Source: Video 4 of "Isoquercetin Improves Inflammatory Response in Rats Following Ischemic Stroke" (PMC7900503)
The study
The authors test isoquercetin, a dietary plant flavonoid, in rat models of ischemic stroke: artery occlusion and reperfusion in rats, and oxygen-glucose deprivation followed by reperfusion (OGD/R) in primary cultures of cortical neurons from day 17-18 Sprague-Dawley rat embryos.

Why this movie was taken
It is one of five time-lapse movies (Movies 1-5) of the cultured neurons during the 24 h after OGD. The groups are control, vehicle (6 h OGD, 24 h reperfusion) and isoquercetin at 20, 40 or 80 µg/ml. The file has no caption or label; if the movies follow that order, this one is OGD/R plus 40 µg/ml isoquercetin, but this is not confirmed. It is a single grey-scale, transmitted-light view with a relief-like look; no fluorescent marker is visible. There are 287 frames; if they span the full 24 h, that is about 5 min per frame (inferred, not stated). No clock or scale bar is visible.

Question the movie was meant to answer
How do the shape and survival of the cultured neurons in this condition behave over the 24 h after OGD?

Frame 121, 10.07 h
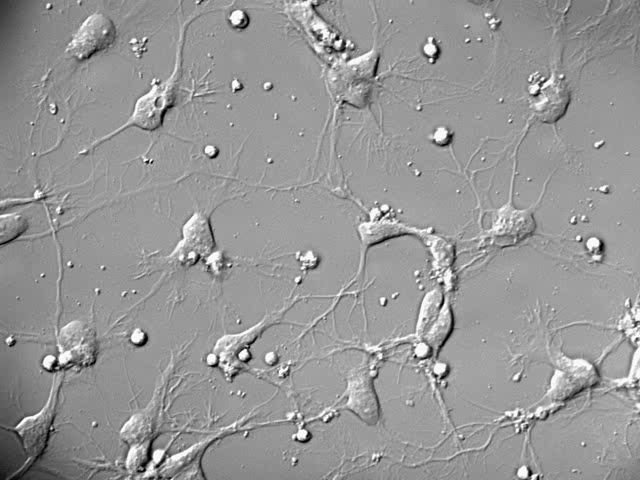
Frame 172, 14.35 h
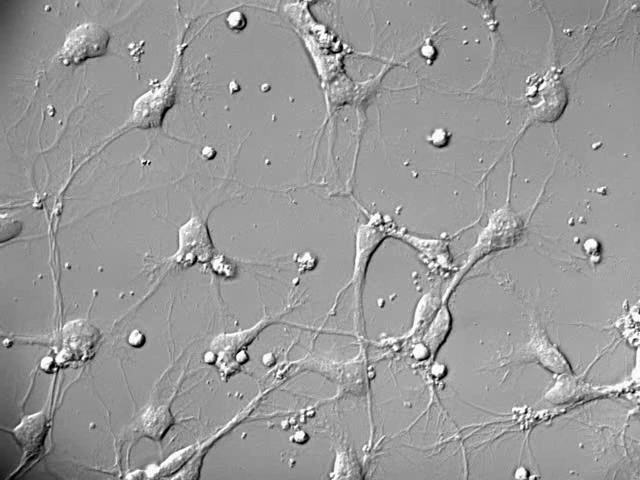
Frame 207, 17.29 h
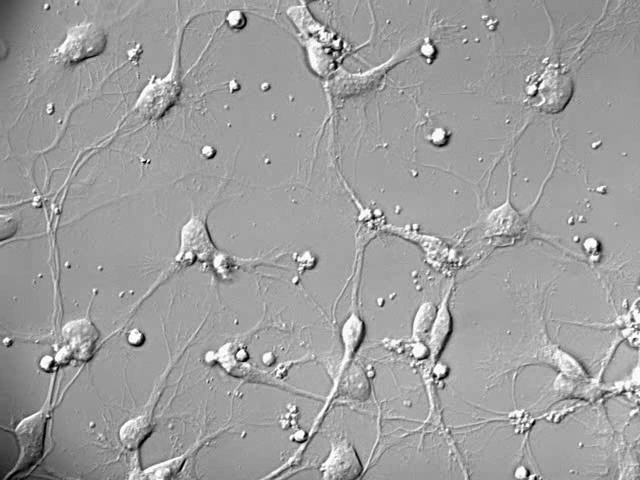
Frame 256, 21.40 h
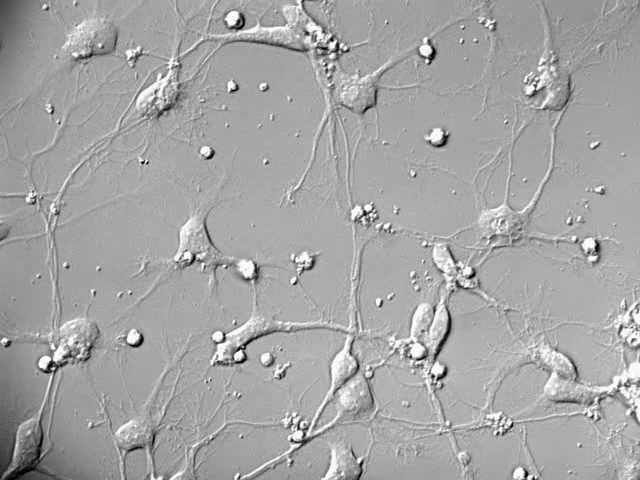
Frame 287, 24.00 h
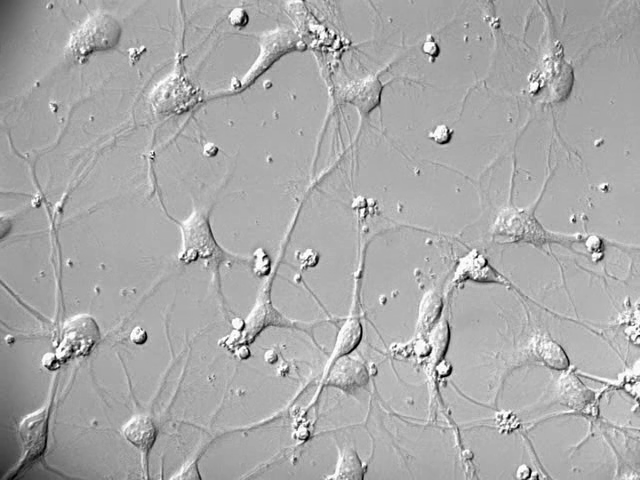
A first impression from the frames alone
A soma travels along its own preformed shaft, passes another soma, then backs up. The frames show the soma leaving the bend by about 15.7 h as a compact spindle. It slides down the shaft, passes the rounded soma by about 18.2-18.5 h, and is partway back up by 20.6-24 h. The shaft looks continuous above and below it throughout. Migrating young neurons move the nucleus with dynein and actomyosin (established), but reversal after passing another soma is less expected of simple forward migration. Inference: the soma may be a mobile load on a tensioned cable, or the neuron may reverse its nuclear motor bias. Either would mean that soma position in such cultures is not fixed after injury.

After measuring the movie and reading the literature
Neuron's body slides along its fibre and back
In a culture dish, one cell's body, probably a nerve cell, slid about 50 micrometres down one of its own fibres, passed another cell, then slid about half the way back.

What cannot be tested here comes first: the movie is unlabelled, so the motor, the centrosome and the identity of the cell are inference, and one field per condition cannot compare treatments.

What is seen is one cell. A spindle-shaped body leaves the bend in the upper centre, slides down a thick process, passes a rounded soma, stops, and comes about half the way back. Drift-corrected tracking gives 147 px down over frames 188-226 and 76 px back by frame 280, while the passed soma moves at most 17 px, late. It is the same cell throughout. By the figure's bar this is roughly 50 µm out and 26 µm back; scale and clock are inferred.

Two parts of the first reading change. The shaft was not laid beforehand by others: the cell built its own process, redirected it, and sent a swelling ahead of the soma. Nor does bulk sliding of the shaft explain the return: a bead on the upper shaft stayed put over frames 263-278 while the soma climbed, then moved the other way, and debris beside the lower shaft stayed still. This rests on one bead, which might sit on a companion process. A crossing process matches a pause but came after the reversal began.

In the other movies, out-and-back trips were noticed in 2 of 4: Movie 5, tracked, and Movie 3, by eye. The uninjured control shows one-way sliding past a round soma; no reversal was noticed there or in vehicle in 30 sampled frames each. So sliding needs neither injury nor drug. All 3 reversals lie in isoquercetin wells, which I cannot interpret without more fields. Passing and repassing another soma was seen once.

The paper uses the movies for survival and morphology. Its 40 µg/ml panels show another field; its 80 µg/ml panels incidentally show the Movie 5 spindle displaced. Supplementary images 1, 2, 3 and 6 show no motility; MAP-2 staining supports mostly neuronal cultures. Images 4 and 5 were not opened.

Reversal is known: cultured cortical interneurons reverse through a new leading process, and bipolar Schwann cells turn their tail into a front, even in controls. The best reading is a still-migratory embryonic neuron changing direction along a kept bipolar process. It is a real event of a known kind, worth little beyond a reminder that, in the cells followed here, soma position was not fixed.

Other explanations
1. Passive load on a tensioned shaft: about 12%. For: straight shaft, possibly anchored at both ends; the neighbour also shifts up to 17 px late. Against: bead and debris do not move with the soma, one bead only. Cutting or tension tests were not possible. Unequal tension without bulk sliding is not excluded.
2. A crossing process from the left neuron deflects the soma: about 8%. For: it lies just above the soma at frames 252-268, matching the pause at 251-259. Against: reversal began at frames 226-235, before contact, and the soma later passes that level.
3. Glial cell or progenitor (identity question, overlaps the main reading): about 12%. Some nuclei in these cultures lack MAP-2.
4. Drift, splice or different cell: under 2%. No duplicate frames; one jump of 1.8 times the median difference at frame 194-195, tracking continuous.
5. OGD or isoquercetin effect on reversal: cannot tell. The 3 out-and-back events are all in isoquercetin wells and 0 were noticed in control or vehicle, but one field per condition and no denominators. Effect on sliding itself: not needed, since the control has it.

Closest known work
Nearest opened: PMC10695954 (passages): migrating cortical (MGE) interneurons on cultured substrate; a branch formed at the soma/swelling lets the centrosome select a new leading process, giving direction changes including polarity reversals. Same: embryonic forebrain neurons in culture reverse. Differs: mouse MGE cells, no OGD, described through a new branch with the old leading process retracting; here both processes persist.
PMC3522601 (passages): bipolar Schwann cells reverse, trailing tail becoming new leading process, also in 12.5% of 16 DMSO controls. Same geometry; glia, not neurons.
PMC7642122 (passages): interneuron swelling and nucleokinesis; centrosome enters trailing process under JNK inhibition. Mechanism lead.
Abstracts only: PMC11310688 (Nesprin-2 coordinates kinesin-1 and dynein), PMC4245908 (axophilic migration). One OGD search gave no report of soma shuttling.
Left as new: only the case itself, one cell passing and repassing another soma with both processes kept.

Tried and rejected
Drift and splice, a different returning cell, a preformed independent cable, and equal shift of shaft or neighbour: rejected. Failed or not relied on: texture segmentation of soma area merged the whole network; tracking of the bend cluster wandered, and the bead track jittered by a few px. Shaft width and lower-process tip not measured. Movies 1 and 2 searched by eye in 30 frames each, not tracked exhaustively. No files of the supplementary images were readable in the sandbox, so they were viewed instead.

